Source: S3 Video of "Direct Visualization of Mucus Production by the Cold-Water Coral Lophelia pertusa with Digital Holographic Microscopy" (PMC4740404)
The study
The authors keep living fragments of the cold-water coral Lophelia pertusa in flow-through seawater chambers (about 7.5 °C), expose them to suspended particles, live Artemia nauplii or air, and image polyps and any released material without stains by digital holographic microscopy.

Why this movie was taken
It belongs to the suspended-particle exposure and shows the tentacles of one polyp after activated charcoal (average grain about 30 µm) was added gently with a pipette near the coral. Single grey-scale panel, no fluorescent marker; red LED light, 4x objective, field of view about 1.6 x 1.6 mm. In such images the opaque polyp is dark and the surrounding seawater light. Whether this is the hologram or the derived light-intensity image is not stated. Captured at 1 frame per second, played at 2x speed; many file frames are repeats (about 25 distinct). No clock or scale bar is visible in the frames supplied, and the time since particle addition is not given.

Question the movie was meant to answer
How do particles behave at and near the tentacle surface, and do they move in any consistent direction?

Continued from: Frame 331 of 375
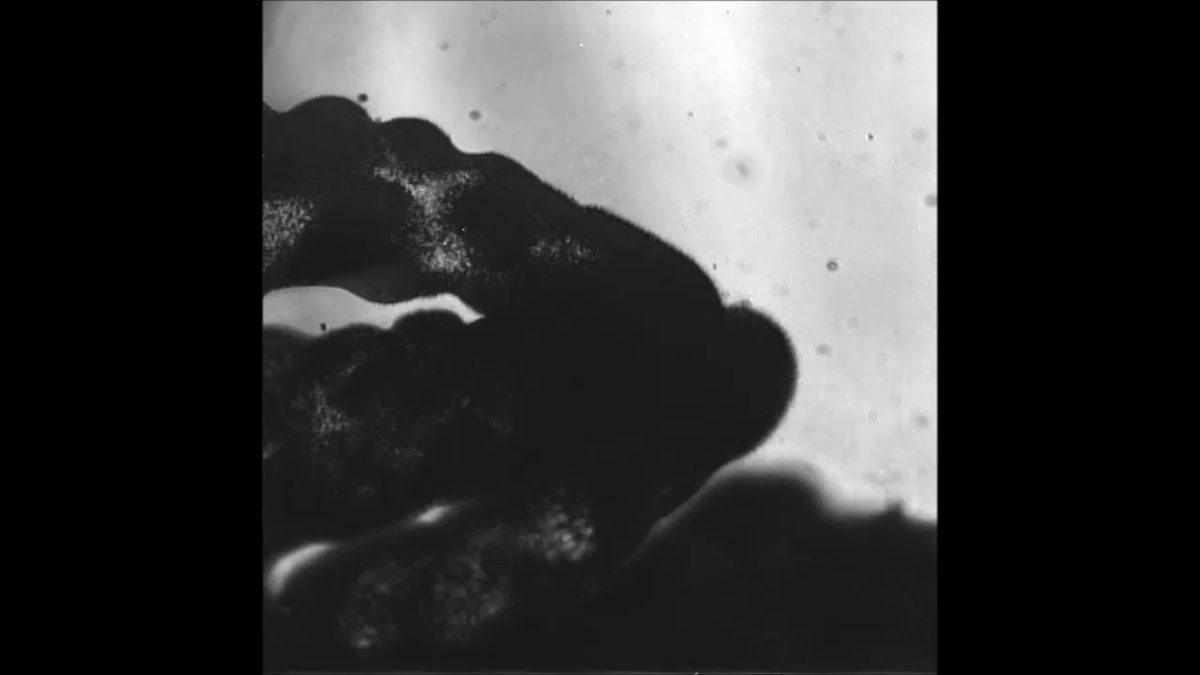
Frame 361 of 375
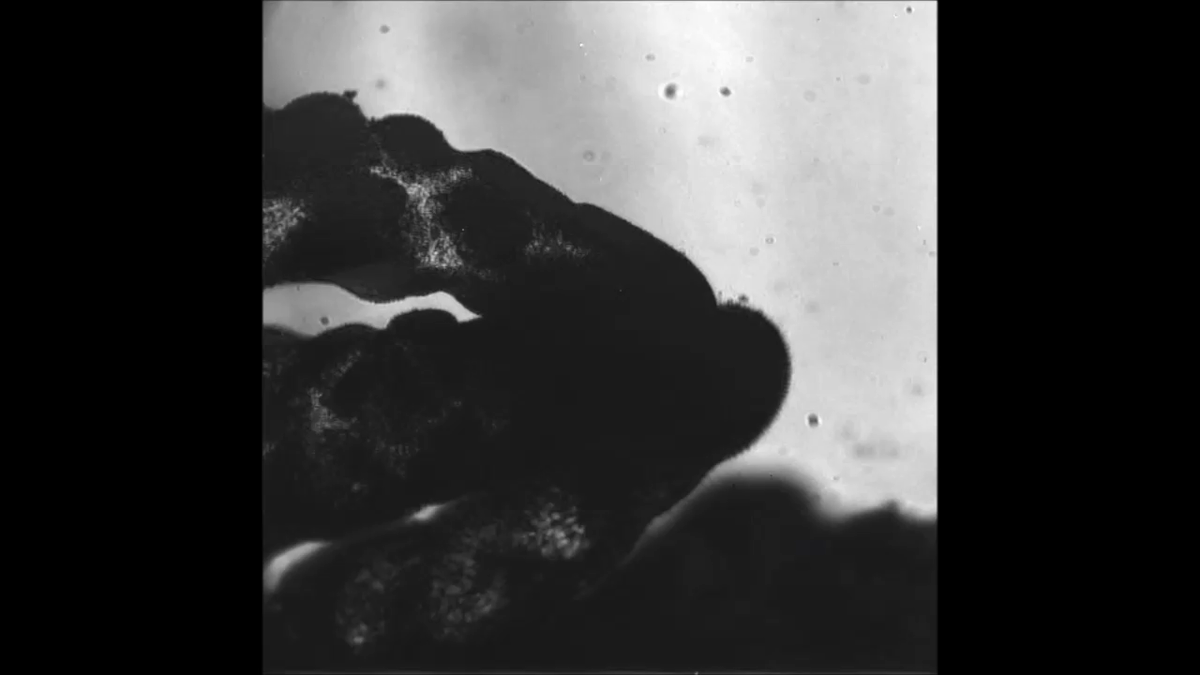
The tentacle now appears to hold its newly collected grains. The upper-flank grain that stood off its bump moves back about 10–20 µm relative to the tissue and comes to rest against it, and a junction-shoulder grain stays while the tissue shifts about 10–15 µm baseward. That grain stands a few micrometres farther off the fringe, beside short upright specks, as grains on a flexible mucus tether might; no strand is visible.

The scene has arrived almost exactly at the movie's opening frame. The posture, the grain at the junction and the one in the gap match it, and the two frames differ no more than neighbouring frames do. So the junction is most likely loading for the first time, just before that opening frame, and nothing here shows that the pocket recovered after being cleared. The upper-flank grain is the exception, missing from its place in the opening frame, so its hold may have been brief.

The water runs baseward and away from the flank, and what looks like one dark grain covers about 0.2–0.25 mm per captured frame. The shared shift of the tentacles probably reflects a nudge to the whole polyp more than individual bending. The grain in the gap lifts slightly and does not follow its bump, so sheltered water, not adhesion, may have kept it there. A small speck near the shoulder may slip baseward along the fringe, but it moves with the current and does not demonstrate ciliary transport.

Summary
*Lophelia* tentacles catch drifting charcoal at the tip and hold it for seconds, probably with a mucus-secreting, ciliated epithelium. The file's 25 captured frames are almost certainly out of order. The jump at 271–286 is about eight times a normal step, frame 361 matches frame 1 as closely as neighbouring frames match, and tentacle spacing changes smoothly only if 286–361 comes first. I therefore read 286–361 as the first 5 s and 1–271 as what followed; timestamps would confirm it.

Read so, the nearly clean tip first gathers grains at the junction with the neighbouring contour (301–361). These grow into a stack about 60 µm tall (by 91) that survives a jolt of the scene (136–151). As the water turns tipward, the stack leans over and the grains sink into the outline (181–226), which is clear by 241. Throughout, the adjacent tentacle draws away at about 4 µm per second and the gap widens nearly threefold. No abrupt tentacle movement, second loading or second flow reversal is established.

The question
Partly answered. Particles behave in three ways. Free grains follow the water, at about 0.05–0.3 mm per second: baseward in 286–361 and 1–121, diverging around 136–151, then tipward to 271. Grains standing off the surface, such as the stack, stay together but sway with that flow, which fits a soft mucus tether, though no strand is seen. At the leading edge, one grain creeps about 0.11 mm around the tip toward the junction in 13 s (1–196), never reversing when the water does.

So there is no consistent direction in the water or among tethered grains, but there is a hint of one at the surface. A speck on the tip's other side creeps about 20 µm in the same sense around the tip (196–271). This does not establish a ciliary conveyor: only two grains show it, beating is unresolved at one frame per second, and the tentacle faces are opaque.

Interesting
1. The leading-edge grain's steady creep, about 6–17 µm per second, continues against the nearby flow after 151 while the fringe beneath it stays put. Cilia move particles toward or away from the mouth in many stony corals (PMC7200650) and are present on the feeding tentacles of *Galaxea* (PMC7430897), so ciliary carriage is plausible; a shortening mucus strand is the main alternative. Confidence is moderate for the creep, low for the cause. High-speed imaging with tracer beads, flow stopped and cilia arrested, would separate them.

2. The junction gathered grains into a stack standing off the tissue. It may be a slow-water pocket where mucus gathers, although the two contours could lie at different depths. I am moderately confident of tethering, less so of the pocket. Refocusing the hologram in depth, labelling mucus with a lectin and mapping flow would test both.

3. The tip's load sank in place, without a visible departure, as tipward flow strengthened. Grains may have been pressed down, drawn in by mucus, carried onto the hidden face, rolled out of view or finally sheared off. A grain that faded from a flank bump was followed by a speck at the same spot (271), so fading is not proof of shedding. Confidence is low. Side views, stepped flow and comparison with food particles would test it.

